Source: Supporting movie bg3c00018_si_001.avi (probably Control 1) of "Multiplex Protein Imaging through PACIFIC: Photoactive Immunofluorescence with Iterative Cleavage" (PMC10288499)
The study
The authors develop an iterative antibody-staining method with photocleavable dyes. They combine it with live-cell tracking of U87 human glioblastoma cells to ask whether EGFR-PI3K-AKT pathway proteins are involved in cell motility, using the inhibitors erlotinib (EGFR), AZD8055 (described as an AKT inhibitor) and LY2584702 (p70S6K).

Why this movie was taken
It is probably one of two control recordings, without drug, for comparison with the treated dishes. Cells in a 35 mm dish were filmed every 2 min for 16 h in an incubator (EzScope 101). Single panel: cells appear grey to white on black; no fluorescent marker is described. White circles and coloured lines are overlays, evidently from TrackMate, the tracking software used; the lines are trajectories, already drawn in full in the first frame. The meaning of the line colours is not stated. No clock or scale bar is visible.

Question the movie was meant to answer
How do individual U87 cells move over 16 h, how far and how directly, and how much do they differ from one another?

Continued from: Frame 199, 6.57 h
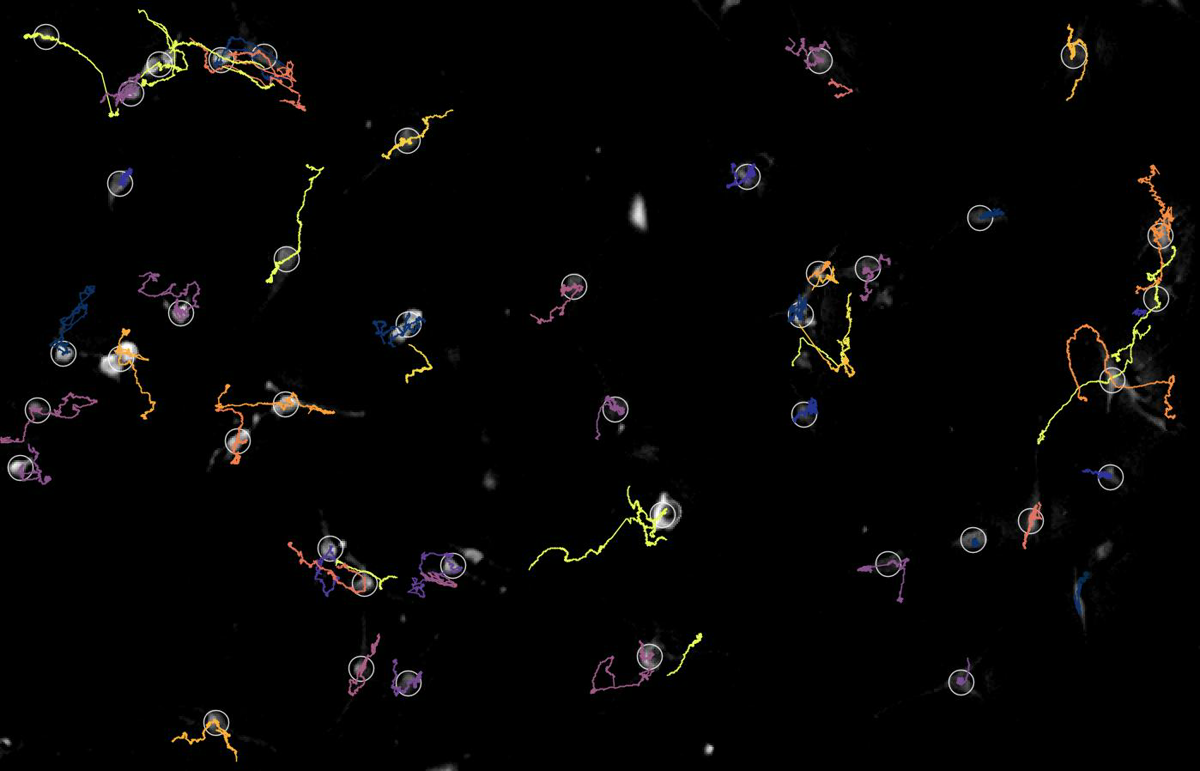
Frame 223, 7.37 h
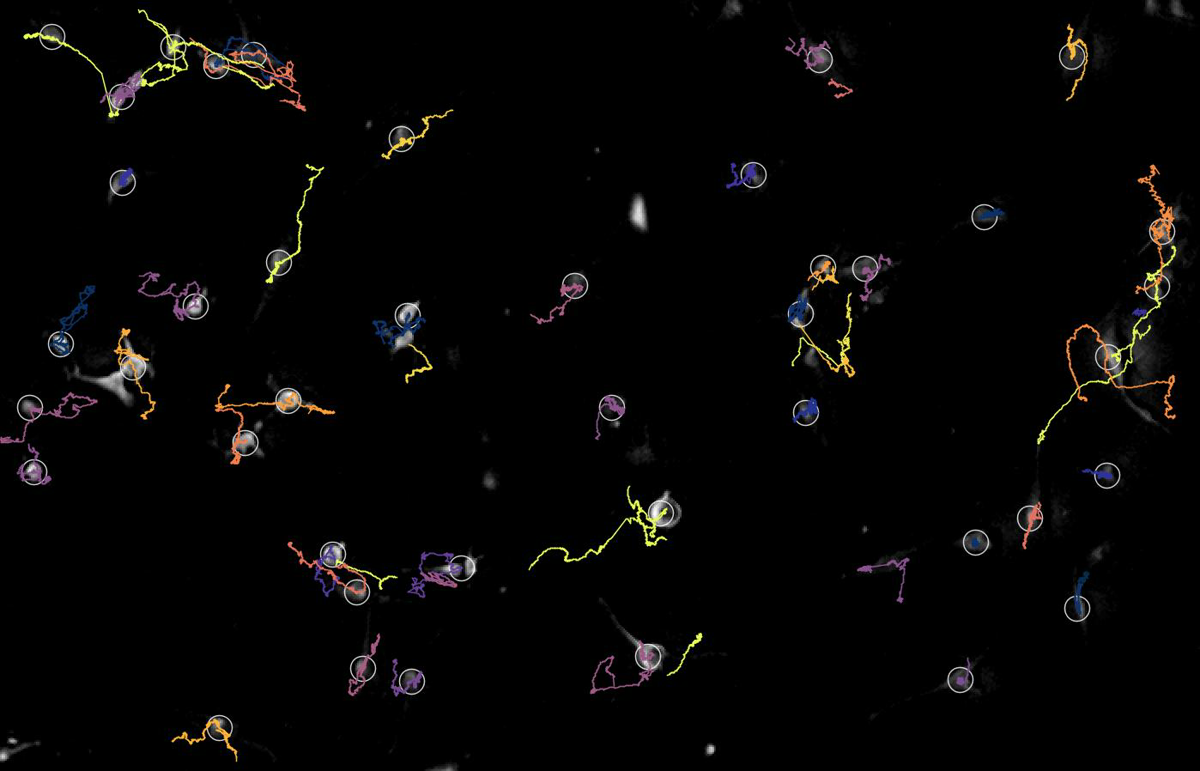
The upper-left rounded cell has become two, which makes division the best reading. Its lengthened body necks by 6.84 h, resolves into two tracked bodies by 6.9 h, and these move more than a body width apart along one line by 7.04 h, each with a process on its outer side.

The rounded cell in the left-hand group is re-gripping the dish, which argues against death or prolonged blebbing. Its outer lobe is still compact at 6.71 h, flattens by 6.84 h, then becomes a tapered body with a long arm by 7.24 h, while the inner lobe stays compact until it shows a short process at 7.37 h. Renewed integrin adhesion and Rac-driven actin assembly would explain such unequal spreading. The two lobes left of centre likewise taper at their outer ends by 6.97 h but stay in contact.

The T-path daughters lose the outward processes that seemed to be their fronts, and the bodies barely travel. The bead between them persists, as midbody remnants often do in other cells (PMC7994562).

The cell above the lower-central one stays a smooth ring throughout, consistent with mitotic arrest of crawling. In the lower-left pair, one cell retracts its upward process by 7.2 h and compacts.

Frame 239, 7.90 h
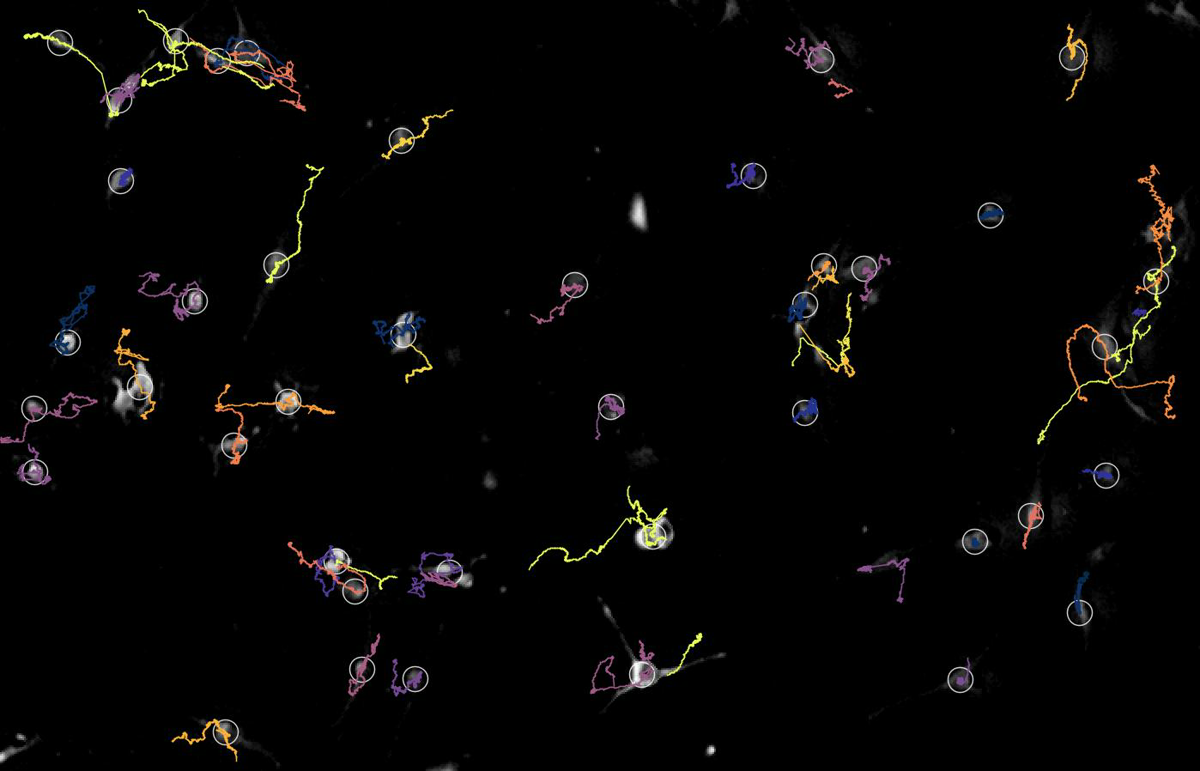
The smooth ring above the lower-central cell abruptly changes: between 7.37 and 7.40 h it breaks into several lobes, and by about 7.6 h two or three packed bodies lie side by side. Furrowing with strong cortical blebbing would do this at the end of mitosis; blebbing alone is not excluded until the bodies part.

Two more cells are probably being prepared for division. The lower-central cell, which recently sent out a long process, does not follow it. Its body shifts about half a body width away and, from about 7.7 h, becomes brighter and compact, while thin arms stay stretched outward. Rising cortical tension with the tips still anchored would produce this, but a multipolar cell contracting between competing protrusions would look similar. The lower-left cell that withdrew its process becomes a very bright round body from about 7.5 h.

In the left-hand group, the re-spreading outer lobe withdraws its long arm between about 7.5 and 7.8 h and compacts again, while the inner lobe slides along the downward arm of its path. They remain in contact, so re-gripping is unstable. Most other cells barely move.

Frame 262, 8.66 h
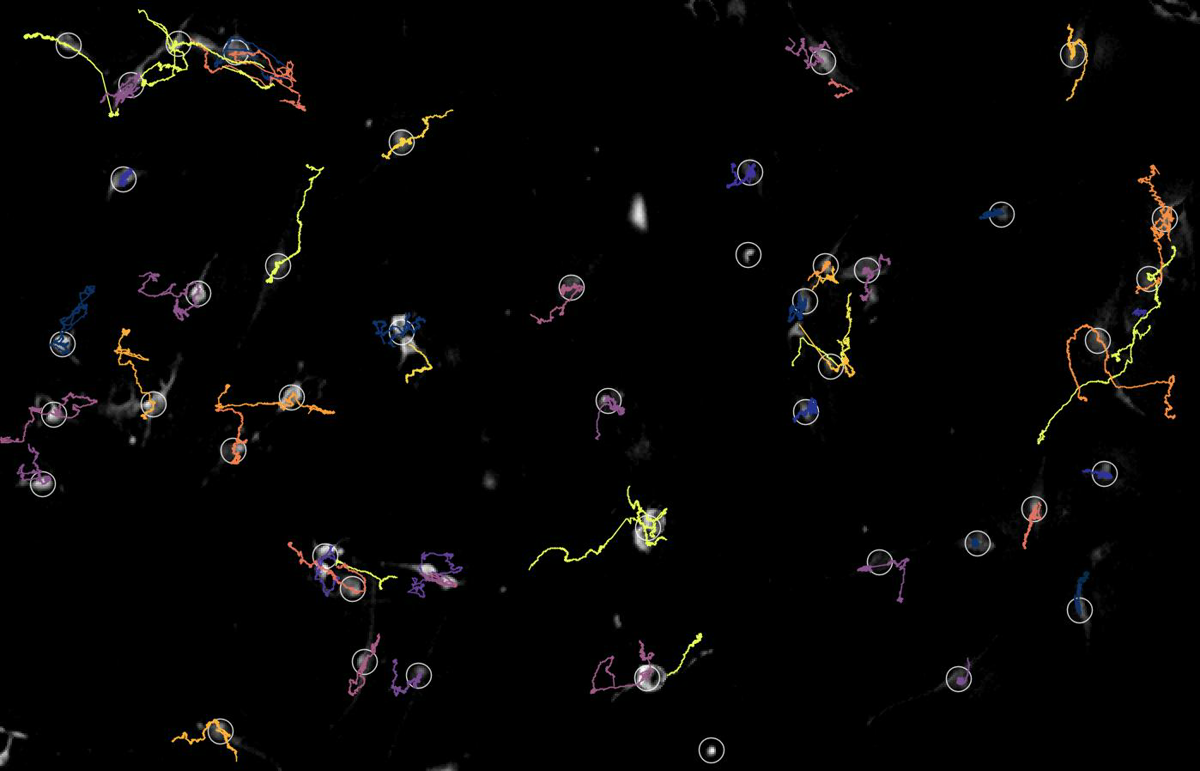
The lower-left rounded cell probably divides. It stays a bright ball to about 8.0 h, becomes two-lobed by 8.1 h, and two bodies sit end to end by 8.4 to 8.5 h, then draw apart and dim slightly by 8.66 h. The sequence matches the T-path division and takes about as long.

The lower-central cell completes its own rounding, which makes mitotic entry more likely than the multipolar tug-of-war I also allowed. Its stretched arms thin and break up by about 8.3 h, leaving isolated spots where they ran, while the body becomes a compact bright ring with no furrow yet. Adhesion loss and rising cortical tension would explain this.

The left-hand group's bright lobes flatten from about 8.2 h into a dimmer, branched sheet with several processes by 8.66 h. The dimming probably reflects thinning as Rac-driven protrusions spread it over the dish, and two daughters are no longer resolved within it.

The packed lobes above the lower-central cell stay in contact and turn around one another. At the left edge, one cell crawls inward by over half a body width. The T-path daughters barely move.

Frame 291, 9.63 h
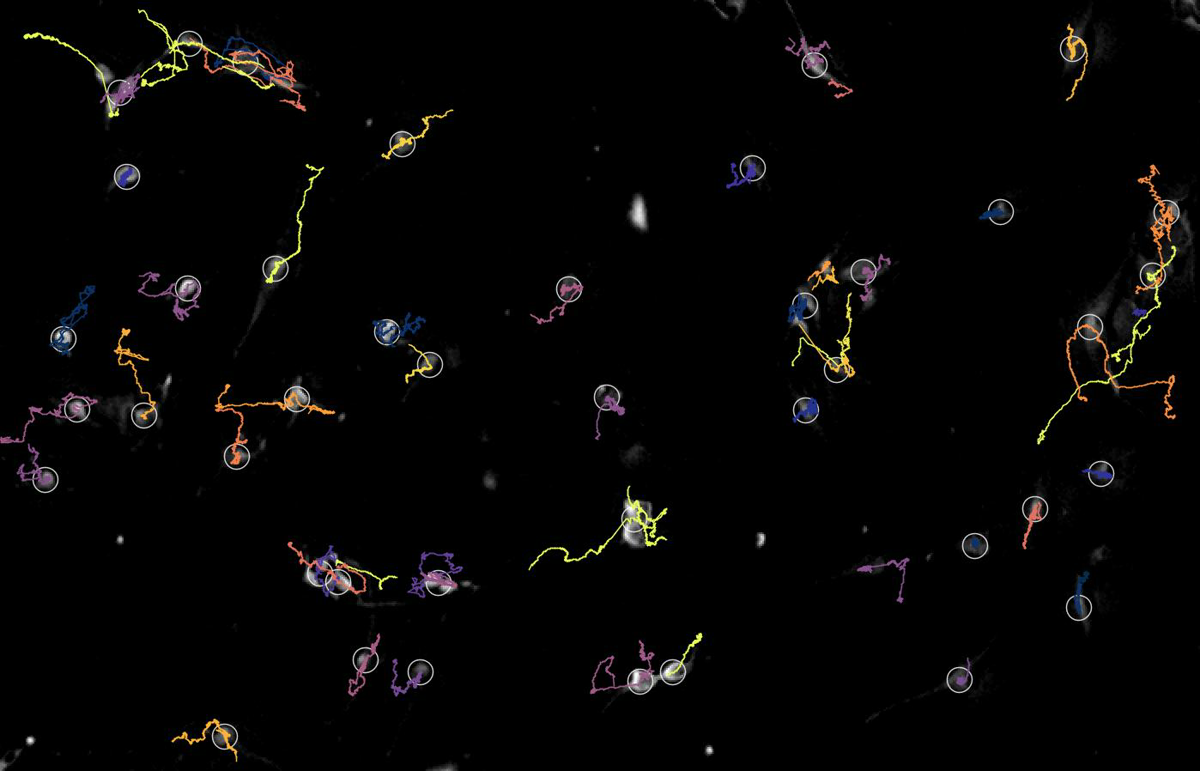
The lower-central cell finishes dividing, which settles the earlier choice in favour of mitosis over a multipolar tug-of-war. It stays round to about 8.95 h, turns lobed and irregular at 9.0 to 9.2 h, and resolves into two bodies between 9.29 and 9.46 h, so the change of shape is quick after more than an hour of rounding. Actomyosin furrowing probably cut it. The outer daughter lies along the line of the mother's former process, and by 9.63 h tapered margins suggest renewed adhesion.

Left of centre, the two-lobed cell finally parts by 8.9 h, and the dimmer body glides about a body width away. It had been a round ball and then two lobes in contact, so late separation of sisters fits better than two touching cells. The lower-left sisters also part, one settling below the other.

In the upper-left group, one cell crawls nearly two body widths to its neighbour, mostly after 9.1 h, holding one front. At the left edge, a cell crawls inward by about one body width. The branched cell in the left-hand group extends a long process, which shortens by 9.63 h without drawing its body after it.

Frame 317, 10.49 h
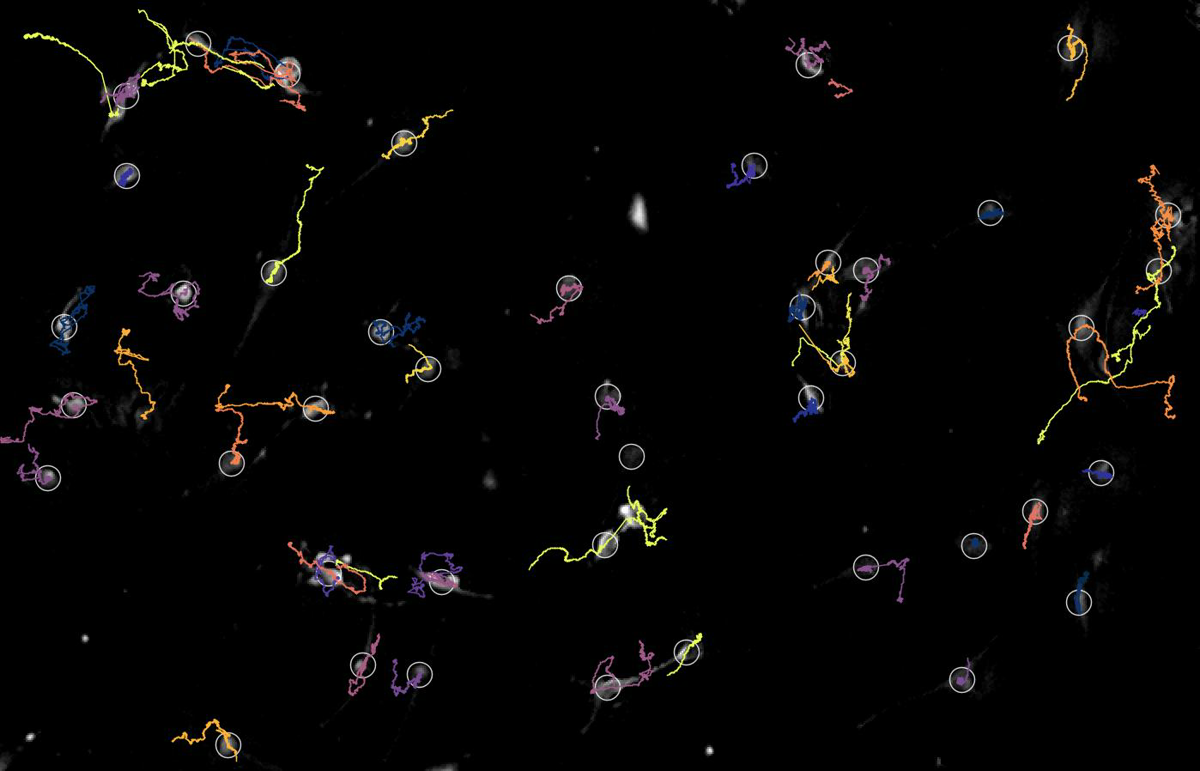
The lower-central daughters are re-spreading and moving apart, so the dividing cell is now yielding two separately migrating cells. From 9.76 h both dim, probably by flattening, as they slide in opposite directions to about three body widths apart. A thin strand still spans the gap, perhaps an intercellular bridge awaiting abscission, although trailing processes could look similar.

The packed lobes above them also part. They stretch by 9.9 h and neck by 10.06 h, and one body then moves along the outgoing arm of its path while a compact bright part stays behind on a strand. After the earlier ring and sudden lobing, daughters of one division fit best, though a strongly anchored rear drawn out by the front is not excluded.

In the upper-left group, a broad, faint cell suddenly loses its grip. Between about 10.09 and 10.19 h its veil vanishes and a bright, granular ball appears more than a body width away, beside an anchored neighbour. Recoil after adhesion failure explains that speed better than mitotic rounding, which took the T-path cell about a quarter of an hour. Near the upper edge, right of centre, a long spindle more gradually withdraws both processes by 10.3 h and becomes compact, a likelier mitotic entry.

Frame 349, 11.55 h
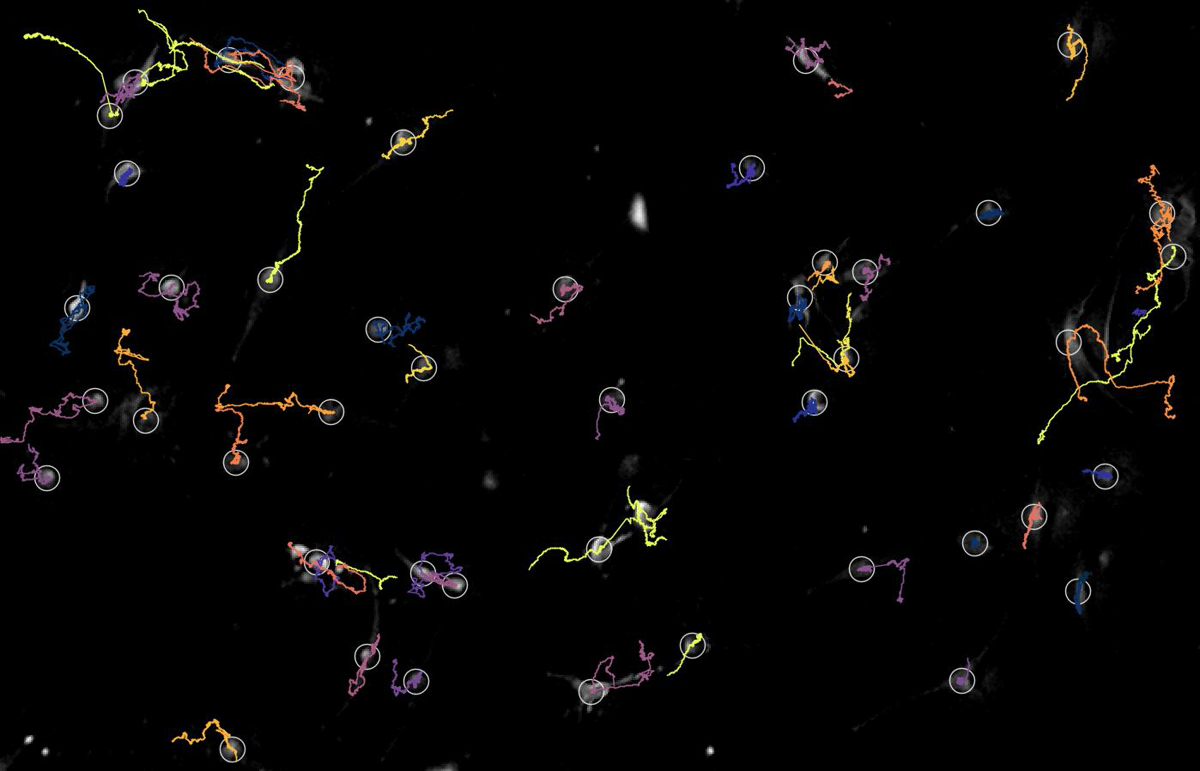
The upper-edge cell, right of centre, probably divides. It stays compact to about 11.0 h, lengthens by 11.1 h, and two bodies lie end to end by about 11.35 h, tapering outward by 11.55 h. Rounding followed by bipolar splitting is the same sequence as the T-path and lower-central divisions.

Other bodies part without rounding. In the upper-left group, a tapered body resolves into two by 11.39 h, as does the elongated neighbour of the lower-left group, so touching cells separating is the simpler explanation there. The compact part left above the lower-central pair does not follow its partner; it dims and sends a faint process the opposite way, as expected of a separate cell.

The upper-left ball stays round to about 10.76 h, bulges into lobes at 10.8 to 11.05 h, then gathers into one compact body again by 11.3 h. Blebbing before re-spreading would do this, and no daughters resolve.

The lower-left group's scattered bright lobes draw toward the outer end of its path, probably as one front wins. One lower-central daughter withdraws a long process by 11.39 h with little travel, while a left-edge cell crawls steadily inward by nearly one body width.

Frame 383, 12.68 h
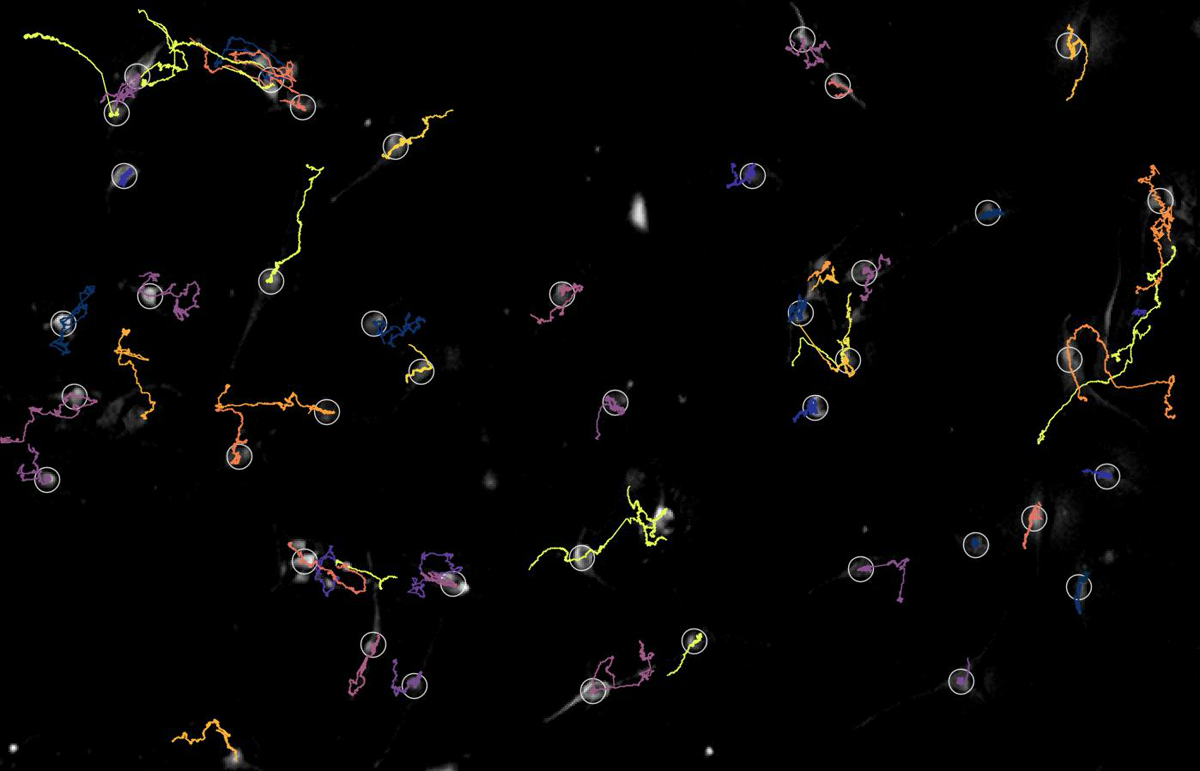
Cells keep changing their fronts and contacts this hour, so net travel stays small. Near the upper edge, right of centre, the two bodies that followed rounding move apart with thin processes on their outer sides, each probably pulling on its own front as a re-spread daughter.

In the left-hand group, the faint sheet draws together into two adjoining oval bodies by about 12.3 h. Two cells side by side are the expected product of the rounded, two-lobed cell there, although one broad cell with two nuclei could look similar without a label.

The lower-left group's elongated neighbour keeps only one circle from about 12.0 h while its second bright part is still visible beside it, so detection rather than fusion explains the loss.

The left-edge cell that had crawled inward backs up by nearly a body width, mostly after 12.3 h, suggesting a new dominant front. One lower-central daughter grows a thick process opposite its older arm without advancing.

In the upper-left group, the ball dims and re-spreads by about 11.8 h, and a faint body slides more than a body width outward. Three bodies are resolved there, as before it rounded, so detachment and re-attachment fits better than division.

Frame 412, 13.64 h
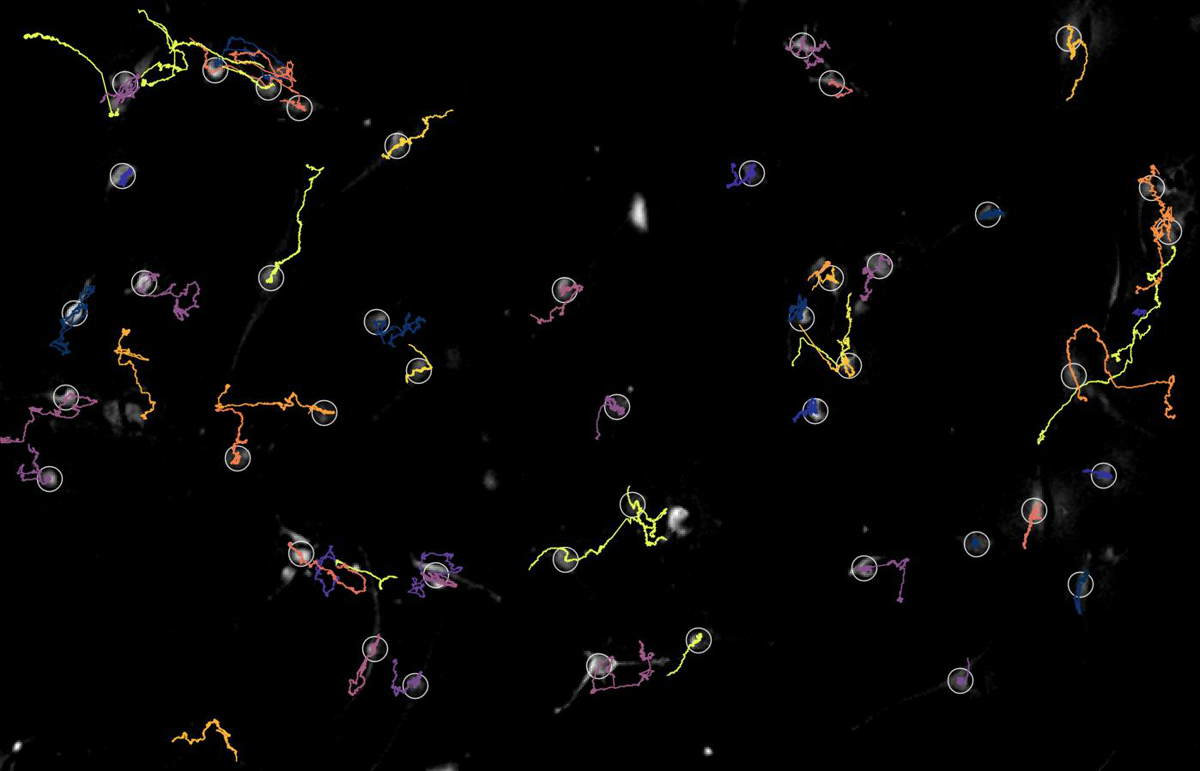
Two lower-central cells are shifting which end pulls. The daughter with the thick process glides steadily about one body width away from it, and the process thins behind her. That process now looks like a trailing rear being drawn out, with traction probably coming from the thinner arm on her other side. The lower-left group's elongated neighbour spreads from a compact body into a spindle, sending out a long process by 13.3 h while its body shifts slightly the opposite way. Protrusion again runs ahead of transport.

In the left-hand group, the two oval bodies become more compact and clearly separate, lying side by side with a dark gap by 13.6 h, which strengthens the reading of two daughters.

Above the lower-central daughters, the outgoing partner keeps moving off, while the bright compact part slides outward and gathers into a rounded, notched body by 13.64 h. It could be approaching mitosis, or detaching or dying. A dim body on its other side, already faintly visible at 12.68 h, joins the path from 13.0 h, so this cluster probably holds at least three cells, and the fork alone does not show division.

The lower-left group stretches a new outward arm but scarcely travels.

